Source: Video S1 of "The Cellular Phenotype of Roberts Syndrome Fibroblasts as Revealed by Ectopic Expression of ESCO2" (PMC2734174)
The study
The authors use SV40-immortalised skin fibroblasts (VU1199-F SV40) from a patient with Roberts syndrome, which lack functional ESCO2, an acetyltransferase involved in sister chromatid cohesion. They stably put tagged ESCO2 back and compare the cells with and without it for cohesion, ESCO2 protein levels and response to DNA damage.

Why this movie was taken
Fixed cultures showed cell-to-cell variation in ESCO2 signal, so individual living cells were followed over time. The cells stably express GFP-ESCO2 from a CMV promoter; grey level is GFP fluorescence, brighter meaning more GFP-ESCO2. No DNA or cell cycle marker is mentioned. This is the untreated culture; a companion movie shows hydroxyurea-treated cells. Single panel, widefield fluorescence, 40X objective, 37°C. The clock runs from 00:00 to 001:14:36, read here as days:hours:minutes (about 38.6 h; with 194 frames, about 12 min per frame), although the caption says hours:minutes. No scale bar.

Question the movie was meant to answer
Do the amount and location of GFP-ESCO2 in a living cell change as it goes through the cell cycle, and if so when and where?

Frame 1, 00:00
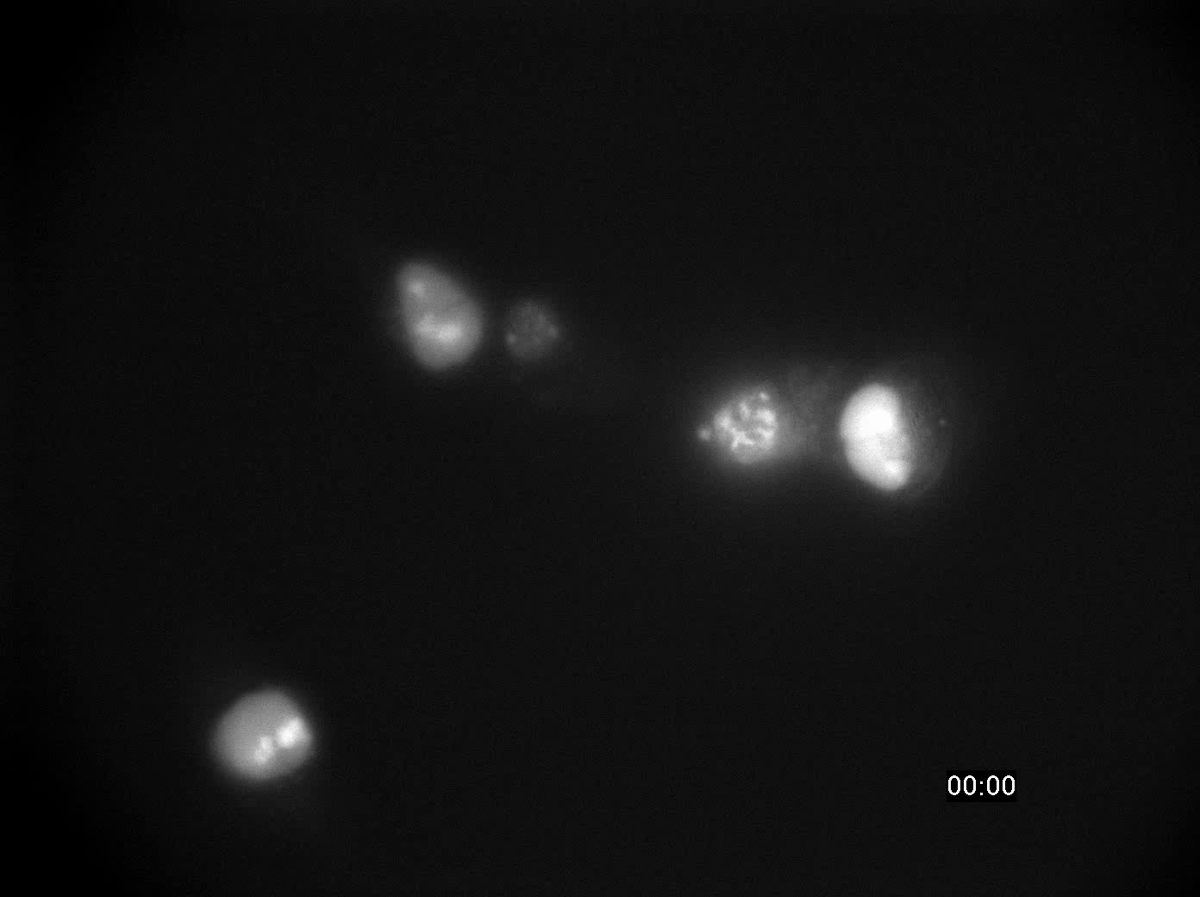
ESCO2 works in the nucleus, where it acetylates the cohesin subunit SMC3 during S phase so that cohesin rings hold the newly made sister chromatids together until mitosis. These patient fibroblasts lack functional ESCO2, and GFP-ESCO2 has been put back. Because a CMV promoter drives it, cyclic changes in fluorescence would more likely reflect protein turnover than normal control of the ESCO2 gene. Following individual cells tests whether the uneven levels seen in fixed cultures are cell cycle stages or fixed differences between cells.

At the start, the visible cells already differ in both amount and pattern. Three hold GFP-ESCO2 throughout the nucleus, with almost none in the cytoplasm, and concentrate it further in a few large patches, possibly nucleoli or heterochromatin. The brightest of these has a neighbour whose GFP-ESCO2 lies in coarse clumps and short threads, with a small separate body beside the nucleus and a faint haze in the cytoplasm. This could be chromatin condensing toward mitosis with a micronucleus, but protein aggregates or a dying cell would fit too. A fifth, small nucleus holds little GFP-ESCO2, mostly in dots. Without a DNA marker, one frame cannot assign stages, and cells without GFP-ESCO2 would be invisible.

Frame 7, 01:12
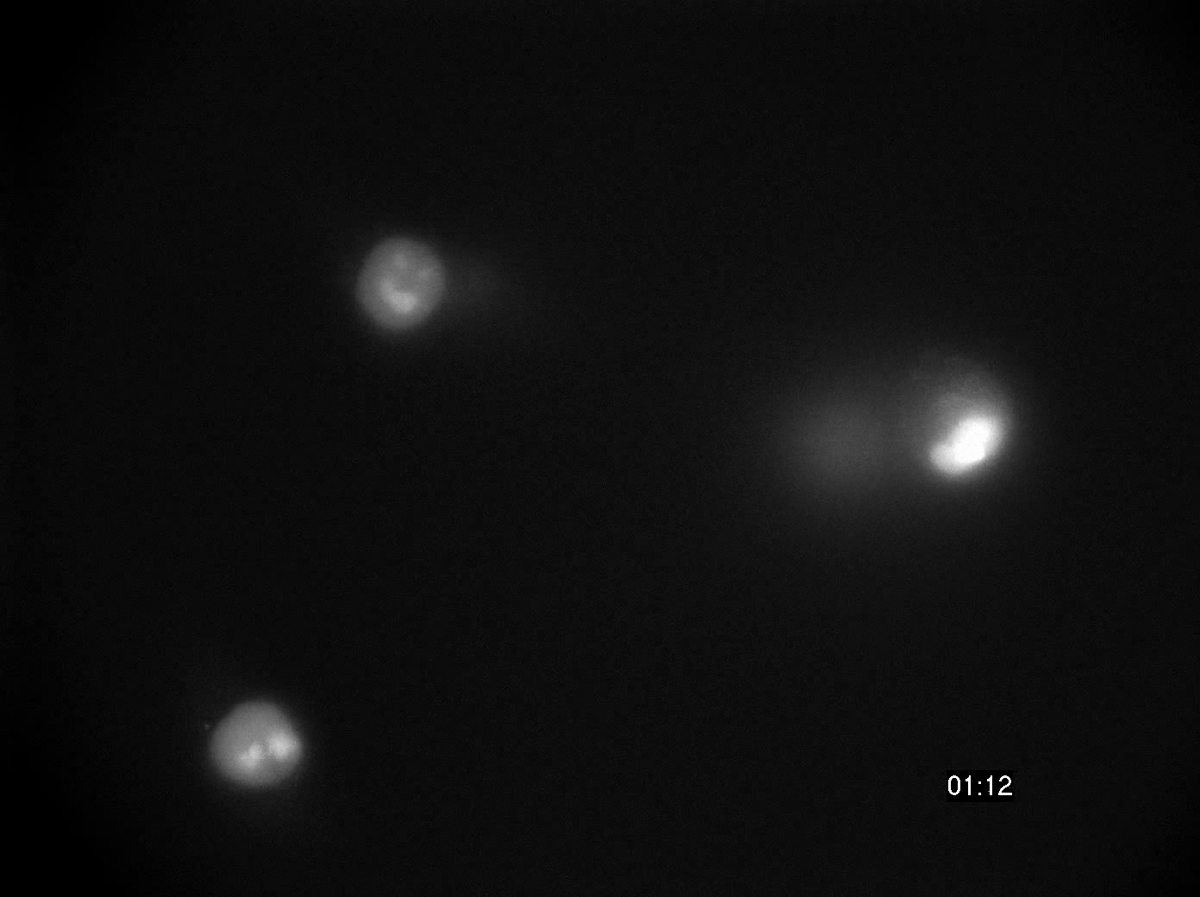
The brightest cell is rounding up and remodelling its nucleus while keeping most of its GFP-ESCO2 there. Its smooth oval nucleus indents and folds by 00:36, then from 00:48 appears as a smaller, intense mass against one side of a rounded cell, whose cytoplasm now shows a clearer GFP haze. Slight leakage or out-of-focus nuclear light could add to this haze. The summed signal of this cell and its neighbour hardly changes, so the protein is being rearranged, not lost. No metaphase plate or paired daughter masses appear, and preparation for mitosis, loosened attachment or stress would all fit.

Its clumped neighbour loses its threads mainly between 00:24 and 00:48, becoming a broad, weak glow. Spreading as it dims suggests the cell is lifting out of focus, so this cannot be read as ESCO2 degradation; the small dotted nucleus blurs similarly. The other two nuclei stay sharp and keep GFP-ESCO2 in patches. One becomes rounder as its patches rearrange, probably partly through nuclear rotation, with no clear cell cycle transition.

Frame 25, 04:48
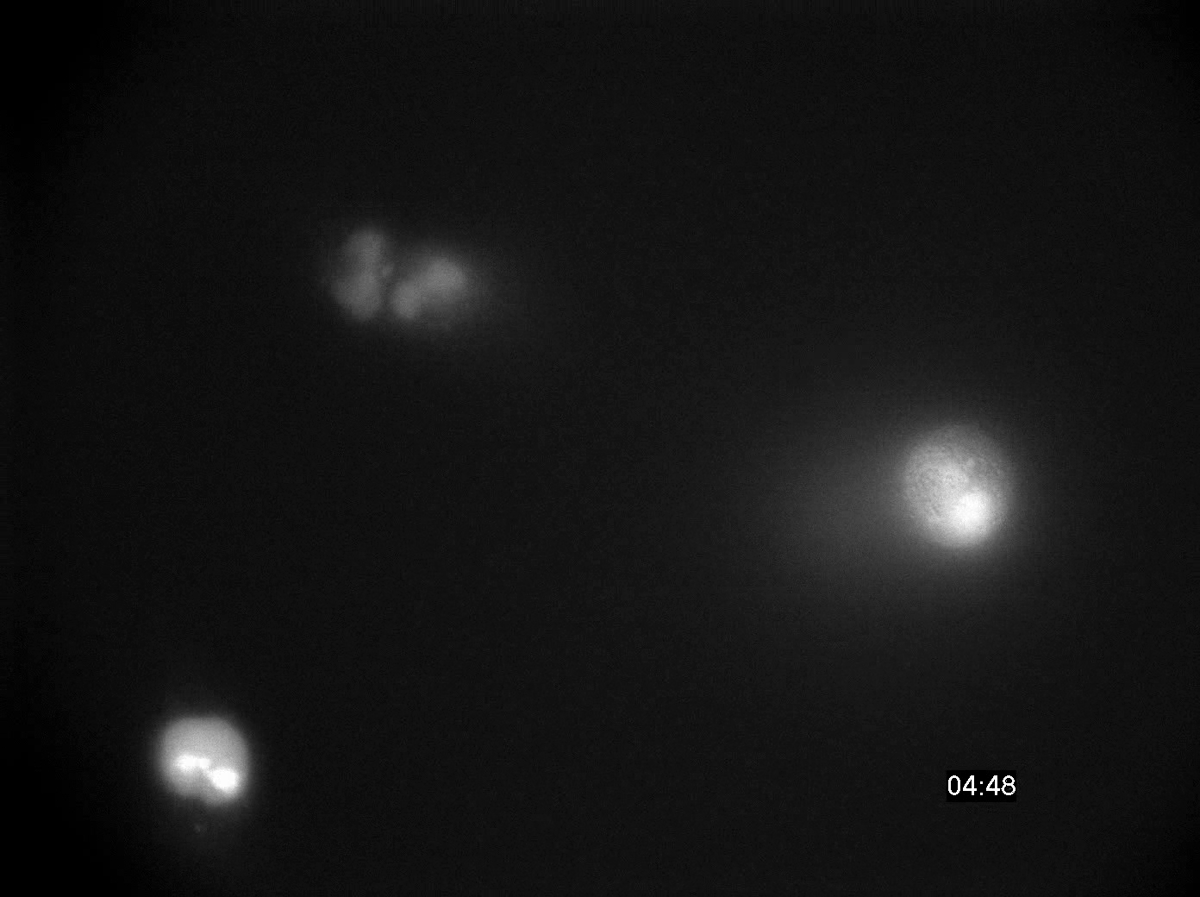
The fibroblast whose nucleus had rounded completes a mitosis, and its GFP-ESCO2 changes both location and amount. Up to 02:24 it holds the protein in a patched nucleus. By 03:00 it is a larger, dimmer, even disc: the nuclear envelope has probably broken down, releasing GFP-ESCO2 through the rounded cell with no visible enrichment on chromosomes. Two evenly filled daughters are present by 03:36, and by 04:12 they concentrate the protein in lobed areas, probably re-forming nuclei that are importing it. Spreading explains the dimmer disc, because the cell's summed signal holds through mitotic entry. After division, however, the daughters together hold about a third less by 04:48, so dilution is not the whole story and degradation at mitotic exit is likely. In HeLa cells total GFP-ESCO2 also drops after division, through the ubiquitin ligase APC/C (PMC9884251).

The brightest cell stays rounded for hours with an uneven bright mass. By 04:48 its GFP-ESCO2 spreads across a granular cell body, leaving one bright patch, much as when the first cell's nuclear envelope opened, although leakage in a failing cell remains possible. The remaining patched nucleus indents but neither gains nor loses protein; it looks brighter after 04:12 only because the display scale follows the brightest cell.

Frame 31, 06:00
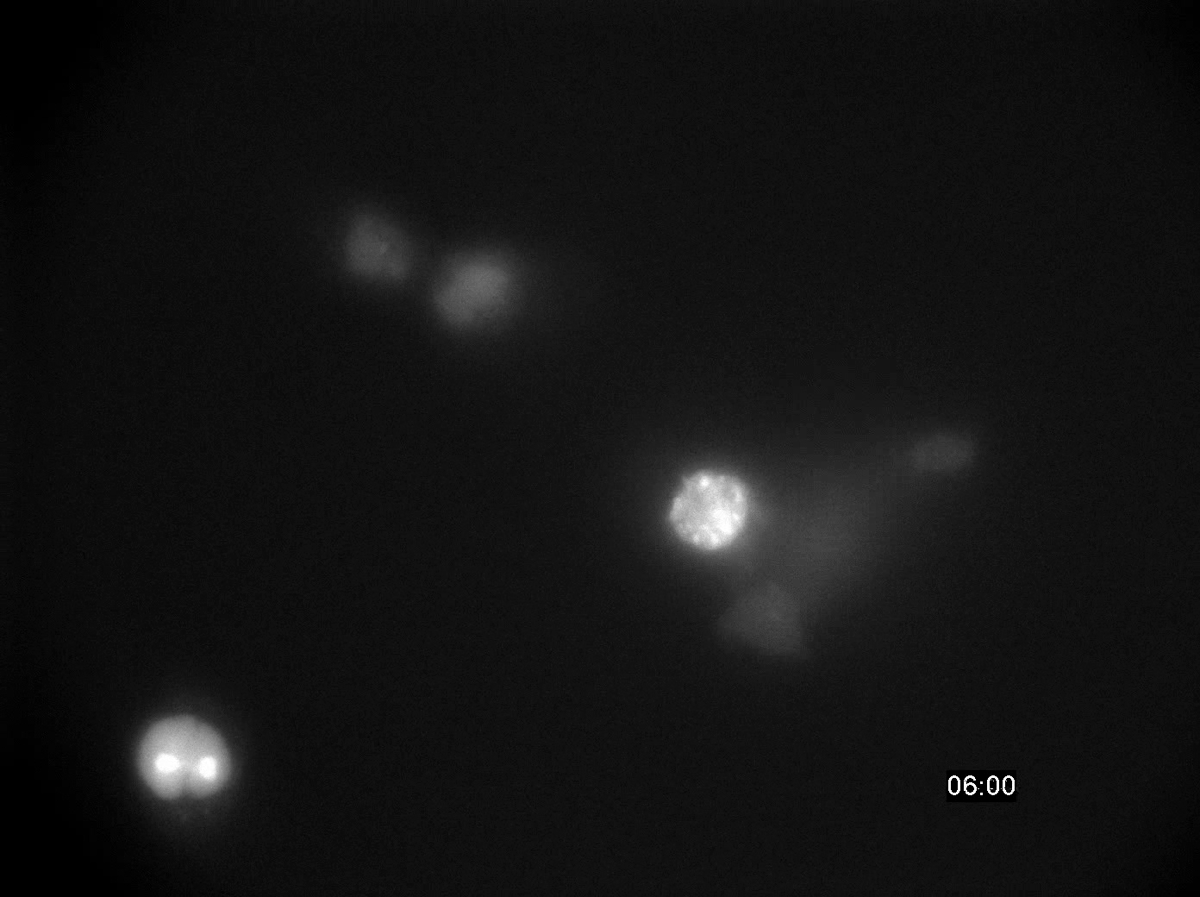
The brightest cell has probably completed mitosis, and some of its GFP-ESCO2 disappears as it does so. From 05:00 to 05:36 the protein fills a smooth sphere with no nuclear boundary, probably after nuclear envelope breakdown and, as in the first division, with no visible chromosome enrichment. By 05:48 two faint bodies, one near the sphere's former site, are joined by a dim bridge, as in cytokinesis; by 06:00 they are fainter still, with a haze between them. Rupture could also leave faint pieces. Much of this sudden dimming must be defocus, since the haze holds light that the sharp bodies lack. Yet the summed signal of this whole group, which defocus changes little, falls by about a quarter between 05:36 and 06:00, so degradation at mitotic exit is likely here too.

A bright, clumped body appears beside them at 05:48. It may be the clumped neighbour returning to focus, but haze persisting at 06:00 leaves a condensed remnant possible.

The first daughters separate and remain weak, without recovery. The last patched nucleus retains GFP-ESCO2 in two bright foci beside a cleft, without dividing.

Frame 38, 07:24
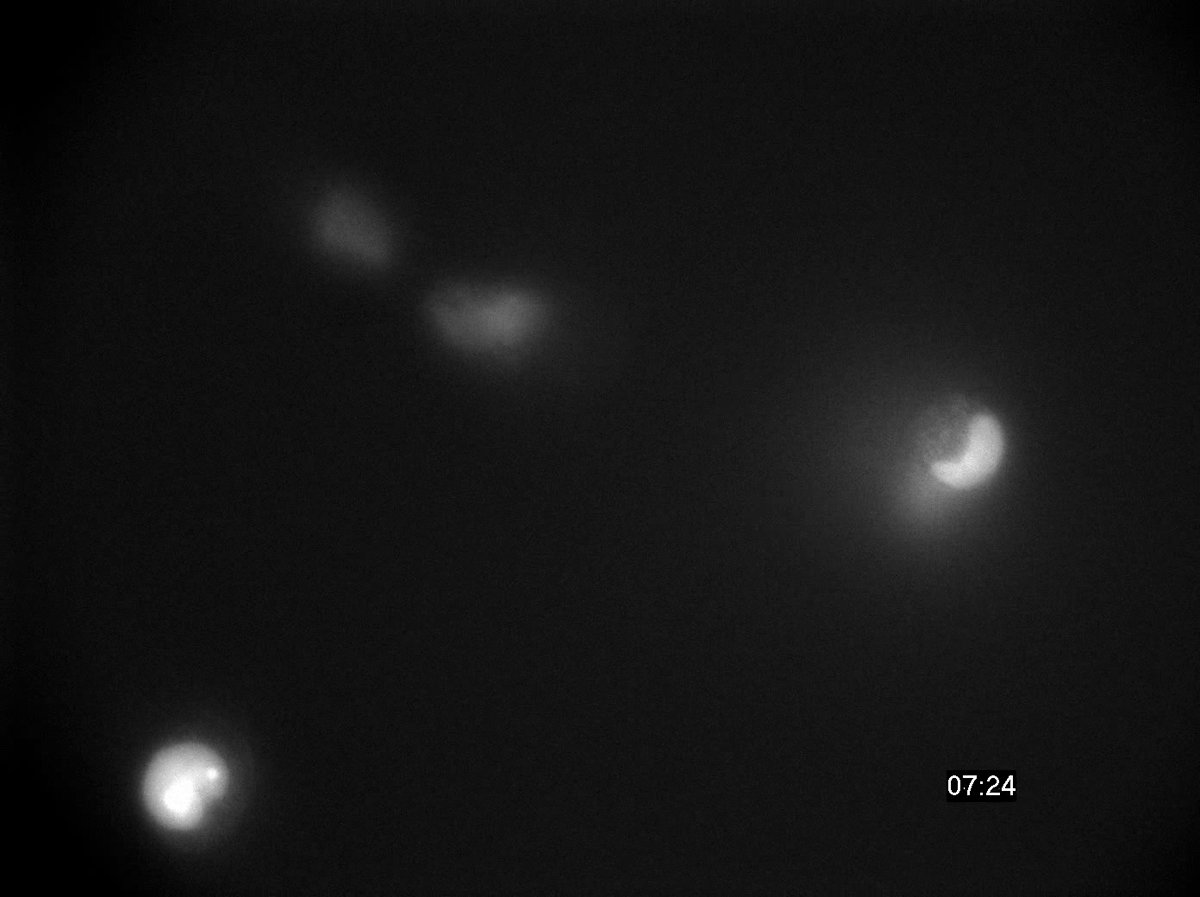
Two rounded cells appear to be gathering GFP-ESCO2 into crescent-shaped nuclei, probably as new nuclear envelopes form after division and import resumes. One emerges beside a faint putative daughter and the other from the neighbouring haze, so calling them sisters remains a guess. By 06:24 both hold brighter protein along one side. In the one that stays sharp, the crescent intensifies and sharpens to 07:24, leaving the rest of the cell dim and granular. Chromatin collapse in a dying cell could also give this crescent. The return of bright nuclei shows that focus hid much of the protein at 06:00, but it is not a recovery in amount: the group's summed signal keeps falling, to about 40% below its pre-division level by 07:24. As that sum includes a neighbour, the dividing cell's own loss cannot be measured exactly.

The clumped body drops out of focus after 06:12, so its fate is unknown.

The first daughters spread but stay dim almost four hours after dividing, together holding only about half of their mother's signal, as expected if ESCO2 is removed at mitotic exit and stays low in early G1. The patched nucleus retains its protein and foci, changing mainly in orientation, with no division.

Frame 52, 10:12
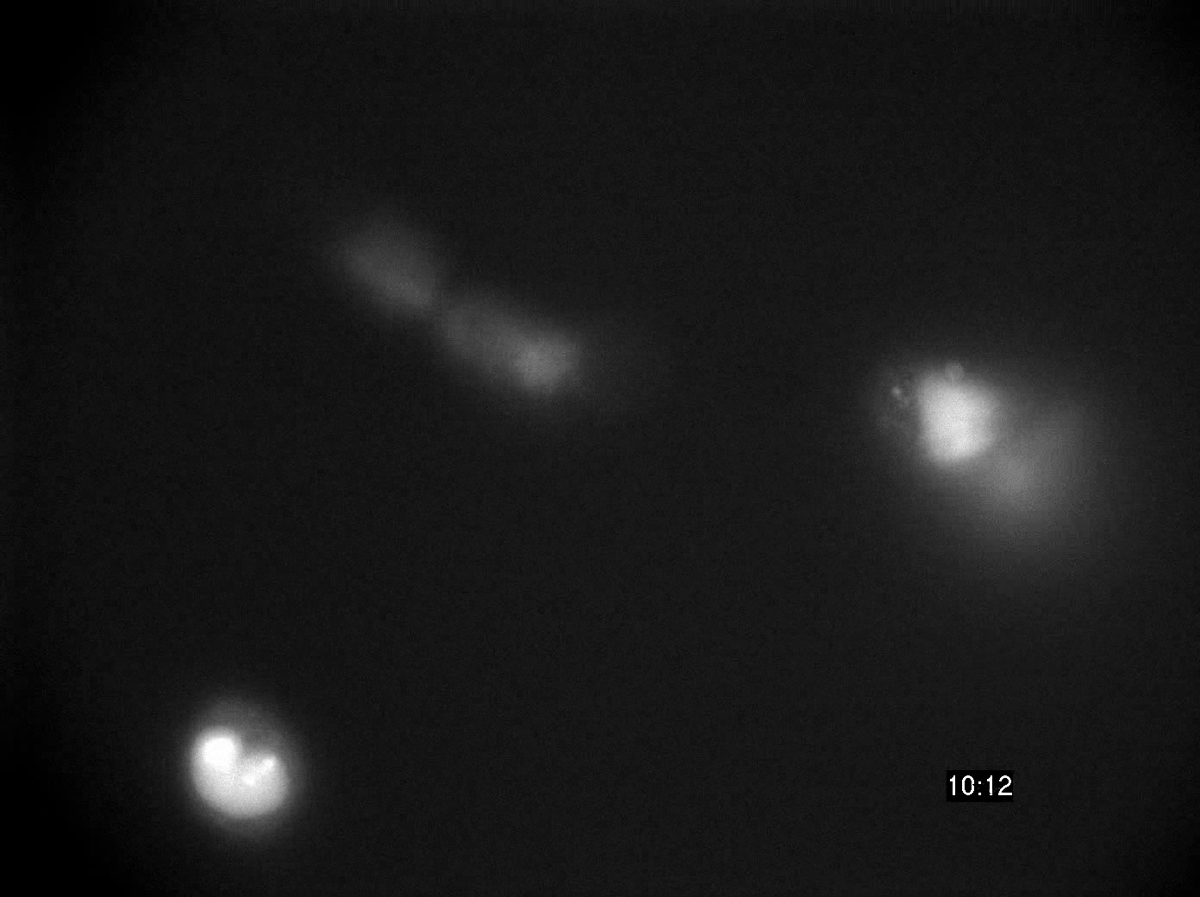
The two cells thought to be sisters still hold substantial GFP-ESCO2 more than four hours after their probable division. By 07:48 the crescent gives way to a longer mass as the cells overlap, so their identities could be exchanged; from 08:48 one has a broad, irregular nucleus with a few small dots beside it. An opening, re-spreading nucleus fits early G1, and the lack of progressive collapse weakens the dying-cell reading, although the dots could be fragments, micronuclei or protein aggregates. The partner stays too blurred to judge.

The first daughters elongate and come together but remain dim about 6.5 hours after dividing. If both pairs are in G1, low GFP-ESCO2 is not a uniform G1 state here; differences in inherited protein or expression, plus focus, probably contribute.

The patched nucleus keeps its two bright areas on either side of a turning, deepening cleft. By 10:12 a clearer haze surrounds it, perhaps cytoplasm of a rounding cell, slight leakage or nuclear glare, but GFP-ESCO2 remains mostly nuclear, so envelope breakdown has not occurred.

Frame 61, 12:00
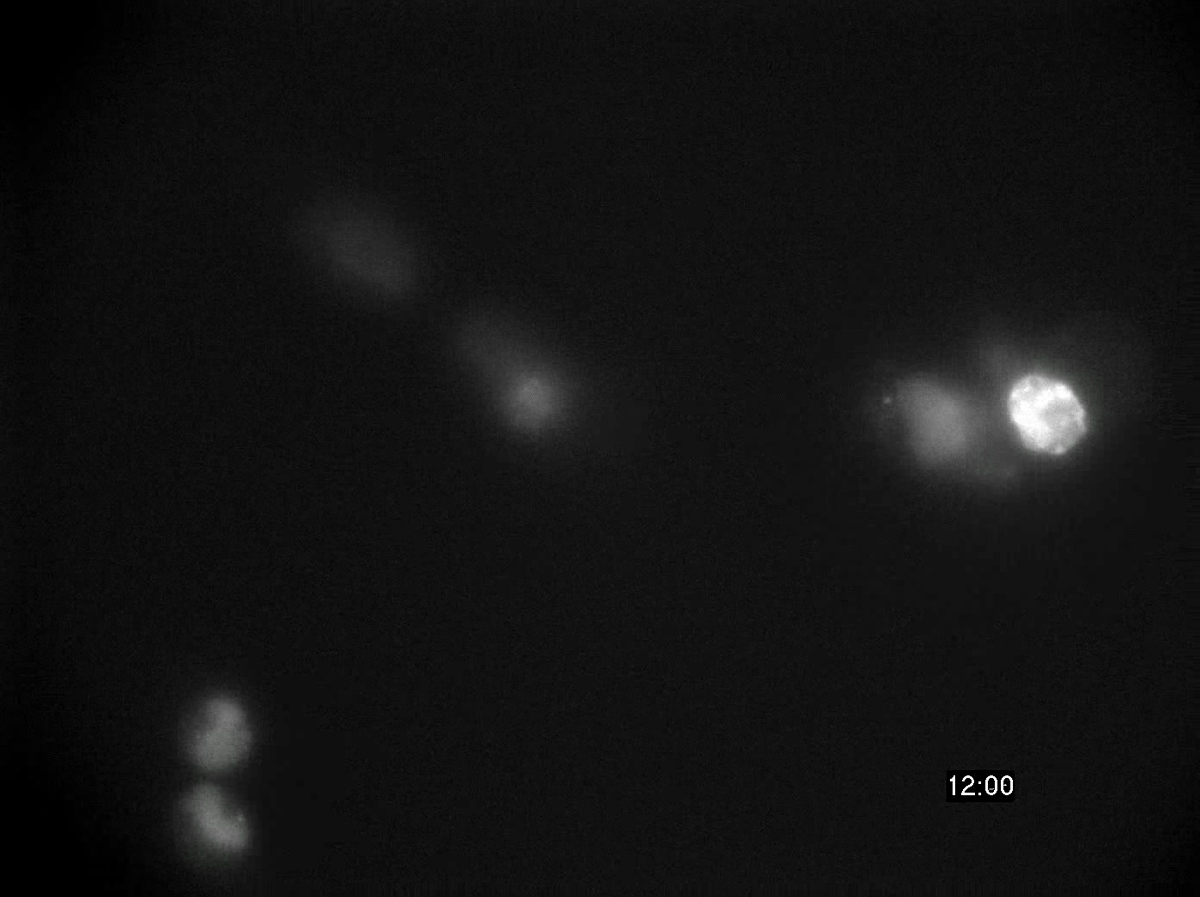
The last patched nucleus enters mitosis, giving the clearest view yet of GFP-ESCO2 leaving its nuclear sites and then declining. Between 10:12 and 10:24 the protein abruptly fills the rounded cell, probably through nuclear envelope breakdown; one small streak remains, gone by 10:48. The haze at 10:12 was therefore probably rounded cytoplasm. The even filling shows no chromosome enrichment, and the cell's summed signal holds steady until 11:00, so entry into mitosis moves the protein without destroying it. Two evenly filled daughters are present by 11:12, and from 11:24 the protein gathers into lobed areas, as expected when new nuclei form and import it. By 12:00 the two daughters together hold little over half of their mother's protein. They look dimmer still because the display rescales as an intense nucleus comes into focus, but the first daughters show no such loss once this is allowed for. Degradation therefore starts at about the time the cell divides, as in the first division.

That intense nucleus emerges from the haze, so it could be the blurred partner or the clumped neighbour. It rounds by 12:00, with GFP-ESCO2 along its rim and in a coarse internal network, possibly marking chromatin. The first daughters stay weak.

